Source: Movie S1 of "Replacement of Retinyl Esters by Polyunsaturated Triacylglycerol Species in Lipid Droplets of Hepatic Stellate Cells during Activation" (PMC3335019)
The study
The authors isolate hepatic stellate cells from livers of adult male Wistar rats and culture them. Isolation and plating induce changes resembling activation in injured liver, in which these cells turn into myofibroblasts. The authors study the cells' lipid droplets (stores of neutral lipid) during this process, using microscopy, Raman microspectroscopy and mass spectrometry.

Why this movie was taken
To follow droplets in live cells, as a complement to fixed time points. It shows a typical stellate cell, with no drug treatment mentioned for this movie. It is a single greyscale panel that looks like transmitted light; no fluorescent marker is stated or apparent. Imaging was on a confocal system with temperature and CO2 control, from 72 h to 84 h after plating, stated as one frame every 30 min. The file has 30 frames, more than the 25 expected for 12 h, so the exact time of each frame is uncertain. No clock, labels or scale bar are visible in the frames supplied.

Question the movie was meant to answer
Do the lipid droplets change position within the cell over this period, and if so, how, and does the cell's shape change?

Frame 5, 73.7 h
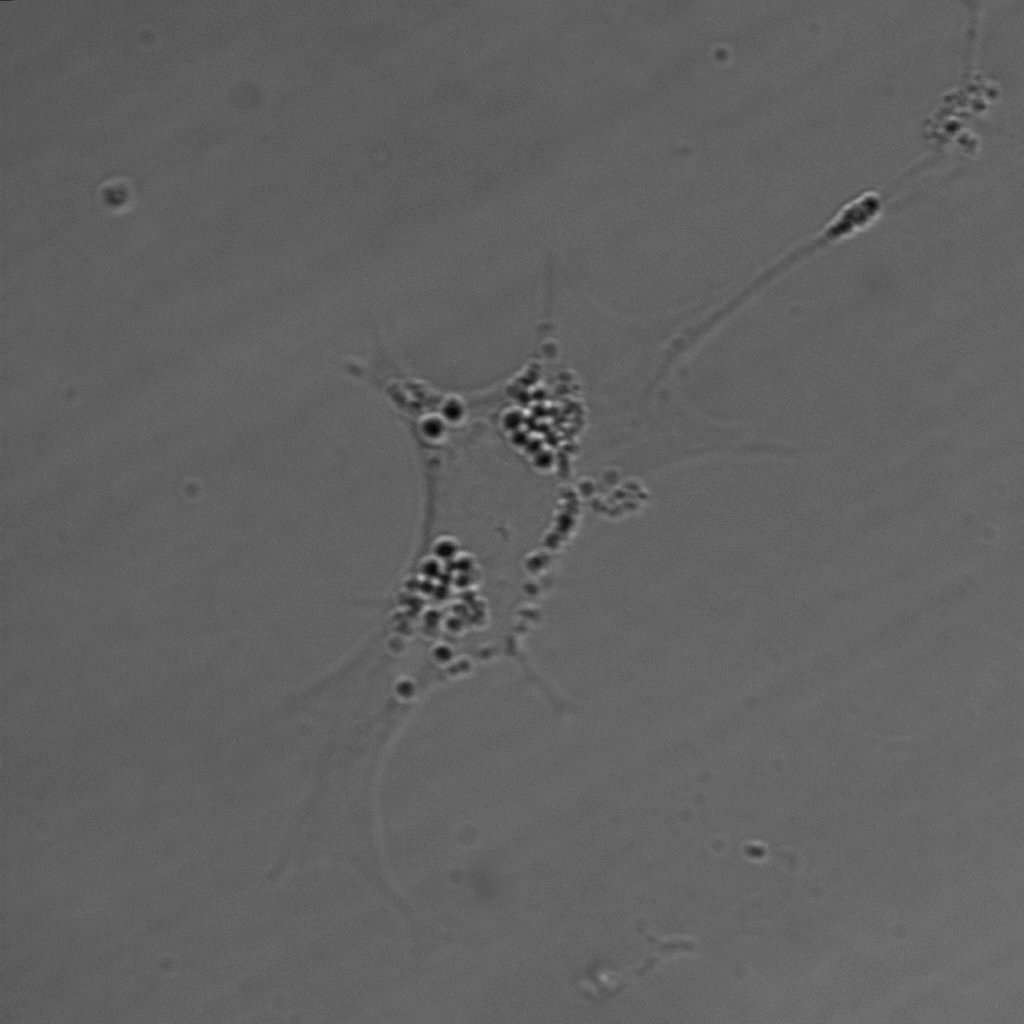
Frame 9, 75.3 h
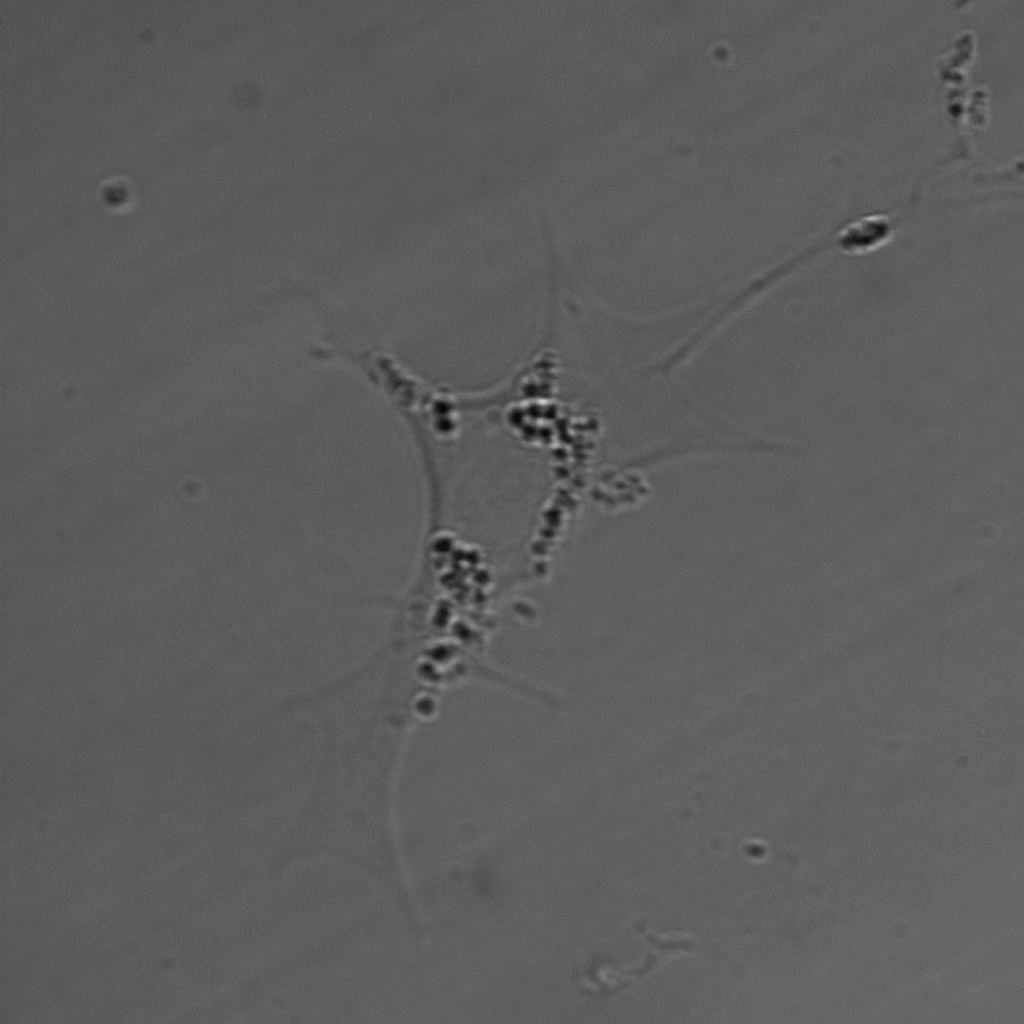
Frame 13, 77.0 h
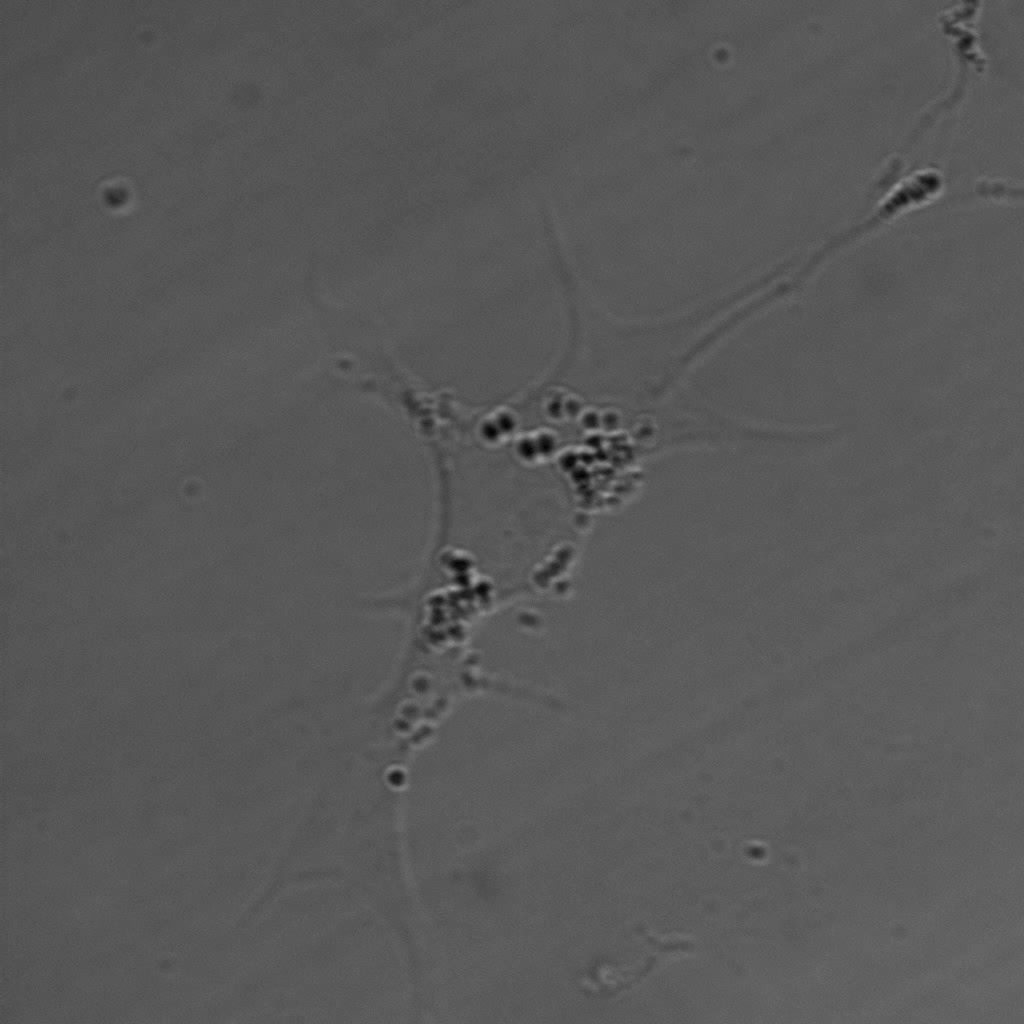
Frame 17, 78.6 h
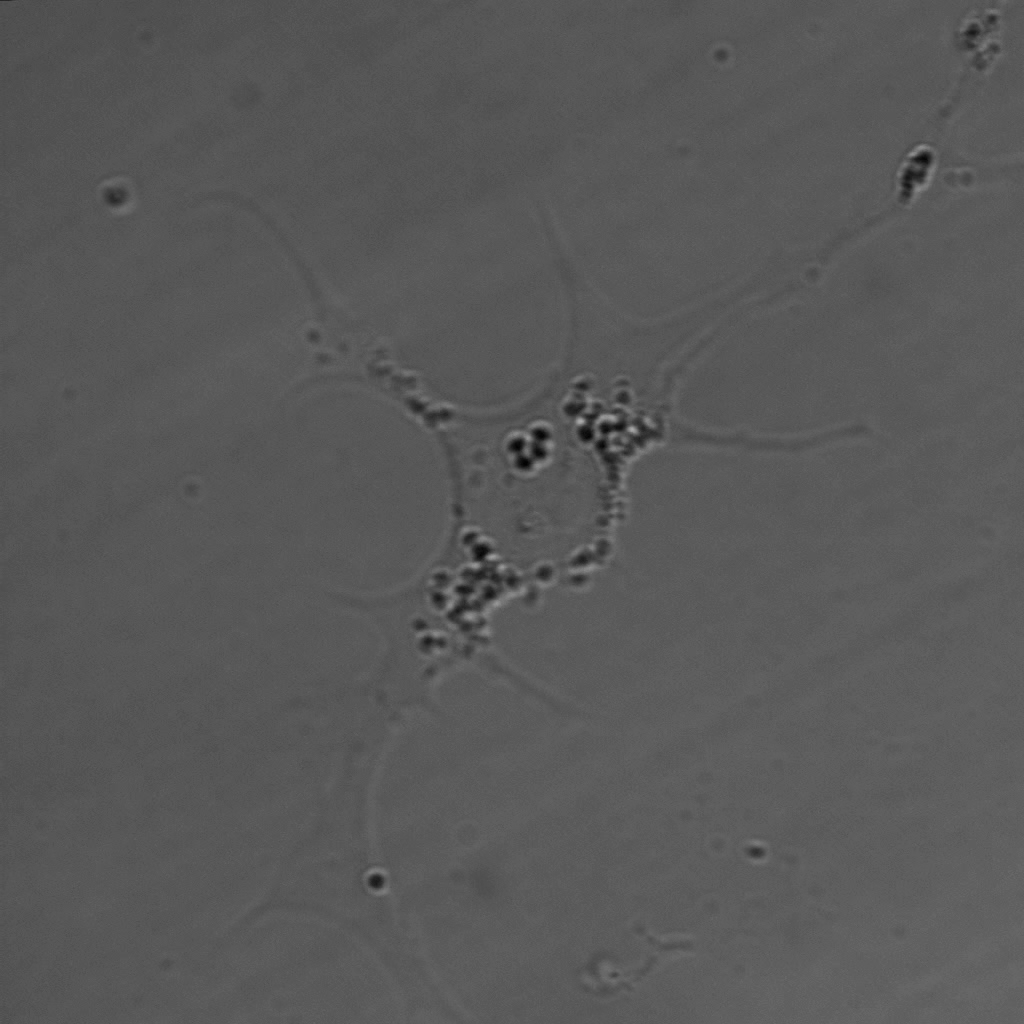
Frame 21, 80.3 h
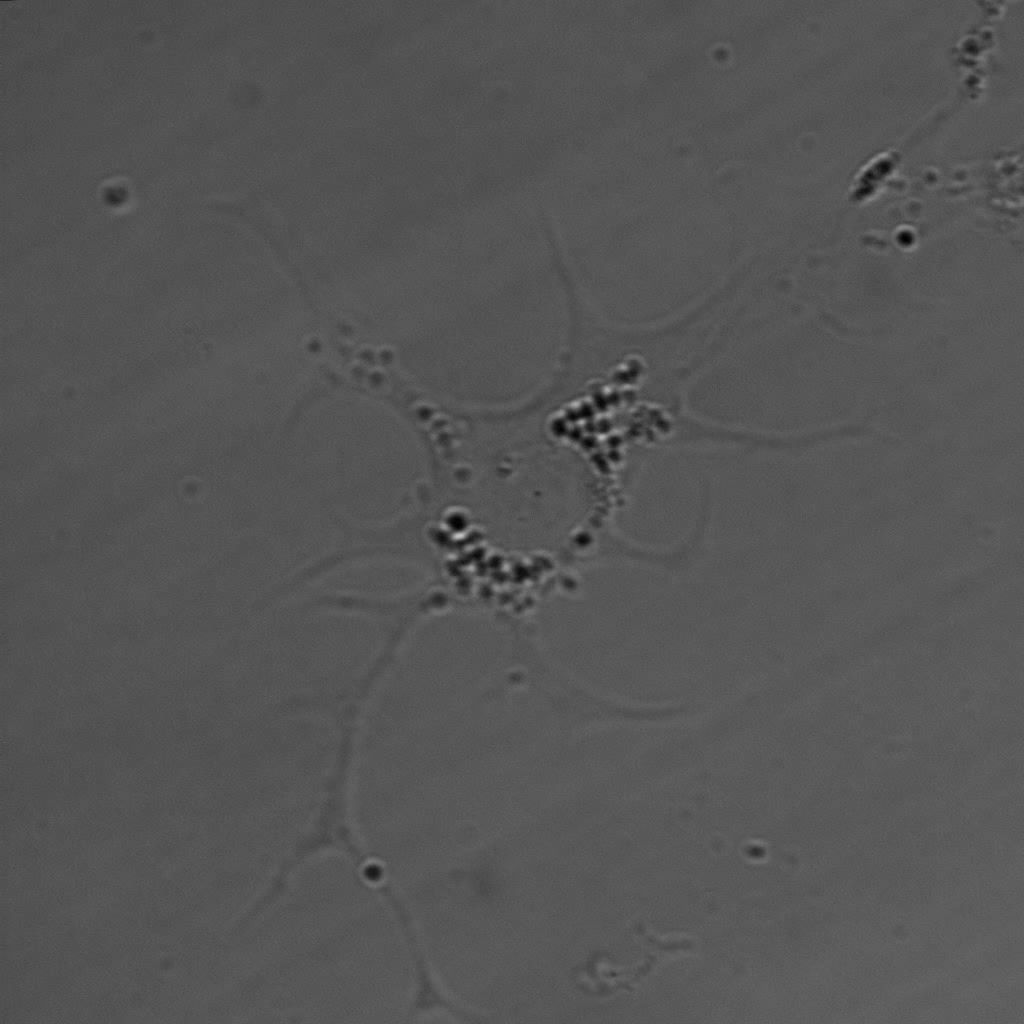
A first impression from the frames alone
A short row of droplets may be handed from one perinuclear store to the other. Seen: at 74.5-75.7 h a straight row of about four or five touching droplets hangs below the upper cluster. From 76.1 to 77.4 h the row is detached on the margin. At 77.8-78.2 h it lies nearer the lower cluster, with extra droplets filling the gap. At 78.6-79.4 h it bridges both stores, and by 79.9 h a similar row remains as an arm of the lower cluster while the upper side has come apart. Inference: the cell may transfer droplets between stores as a unit. The notes treat exchange as possible but unshown, and this is the most trackable case. Individual droplets cannot be identified with certainty between frames.

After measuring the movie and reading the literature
Droplet row leaves one store, then breaks up
In one liver stellate cell, one short row of fat droplets came away from a droplet store and slid along the cell edge, then loosened; some of it may have joined a second store, but the row did not clearly cross as a block.

What cannot be done comes first: this is one event in one cell, there is no second movie, and droplets on the crowded flank cannot be identified securely from frame to frame. A droplet alone on the process is recovered by my linking test in 90-100% of trials with a 50-70 px limit, but one beside the row in only 16-60% over all settings.

Activating stellate cells hold their fat droplets in groups around the nucleus. The first reader suggested that a short row passes from the upper group to the lower one as a block.

The start is real. At frame 10 a row hangs from the upper store; by frame 11 it is separate and stays compact on the nuclear flank until frame 14. The distance to the upper store grows from 19 to 65 px, and the row tips from 65 to 32 degrees. The upper store's own movement adds to the gap. Drift, dimming or repeated frames do not explain this.

Movement as a block is unlikely. Spacing grows from about 10 to 26 px. After nearing the lower store at frame 16 (21.5 px), the row is again close to upper-side granules at frames 17-19 (24, 33, 14 px). At frame 20 the widest break lies in mid-chain. A droplet filling the lower gap at frame 15 probably came from the lower store.

Partial transfer fares better than I first wrote. In linking settings that pass the isolated-droplet control, the lower two of three row droplets at frame 18 end below the break in 70-100% of trials and the top one in 2-13%; all three do so in 2-13%. Starting at frame 14 the figure for all three is 15-22%. These results favour sharing, but 'below the break' is only position, and the weak crowded-flank control means transfer is not shown. Whether the row belonged to the upper store is also open, because droplets line this flank from the first frames. Nuclear rotation is a weak rival: a speck turns clockwise too, but a large droplet pair does not.

The source paper traces one droplet into the lower extension and marks other mobile regions without tracks. Its fixed-cell figures show rows near nuclei but no motion. In engineered cells, clusters already are known to break into smaller moving clusters, with microtubules needed (PMC3692517). What remains new is one uncertain exchange between two perinuclear stores. Mechanism is untested; faster imaging with one store marked would be needed.

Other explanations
1) Whole row handed over as a unit: about 0.05. For: compact and isolated at f11-14, arm at f20; from f14, 15-22% of trials put all three droplets below the break. Against: loosening, renewed upper contact f17-19, mid-chain break; 2-13% from f18.
2) No net handover: membership turns over, and the arm is built mainly from lower-store droplets, with row members returning up: about 0.35. For: gap droplet at f15, upper gap closing f17-19, weak identity control. Against: lower two f18 droplets link below the break in 70-100% of trials.
3) Rotation of nucleus carrying everything round: about 0.08. For: row moves about 40 deg clockwise, and the speck's angle also runs clockwise, 346 to 225 deg over f12-20. Against: large upper-left pair stays at 236-253 deg over f10-17, and the speck passes 7-39 px from the centre, not at a fixed radius.
4) Drift, focus or repeated frames: about 0.02. Other: about 0.05.

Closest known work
Nearest: PMC3692517 (opened, passages). In HEK293 cells with Plin1, live imaging shows droplet clusters breaking into smaller clusters that move apart; dispersion needs microtubules; reaggregation also described. Same: small groups of droplets leave a cluster and split. Differs: engineered, hormone-stimulated cells. Left as new: at most one uncertain case of droplets from one perinuclear store reaching another in a primary stellate cell.
PMC3815211 (opened, passages): bidirectional droplet runs in Huh-7 cells; virus-core-coated perinuclear aggregates have limited mobility. Same: bidirectional movement. Differs: cell type, single droplets.
PMC8067576 (opened, passages): review; droplets switch between clustered and dispersed states.
PMC3335019 (source, opened): movement towards extensions only.
PMC12727127, PMC7184029, PMC3764060 (not opened; search listings): droplet tracking, dispersion, clustering.

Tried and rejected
Automatic nuclear centre and angular kymograph: centres jumped, unusable. Coherent rotation: row turns, large pair does not; the speck does change angle clockwise, which favours rotation, but not at fixed radius. Lower-gap measure: failed at f10, f14, f17-19. Row darkness as a tag: 7,900 to 19,800, no proof of identity. Bridge detector: noisy, depends on hand-placed seeds, and misses the line seen by eye at f5 (51 px). First tracking run: its control failed because the crop cut off the control droplet, so its results are not relied on; rerun in a check. With a 35 px limit the control still failed (17%), so only 50-70 px settings are used; at 70 px the companion control is worst (16%). Comparison set (same unvalidated settings): upper-store droplets linked below in 1% and above in 22%, 76% lost.

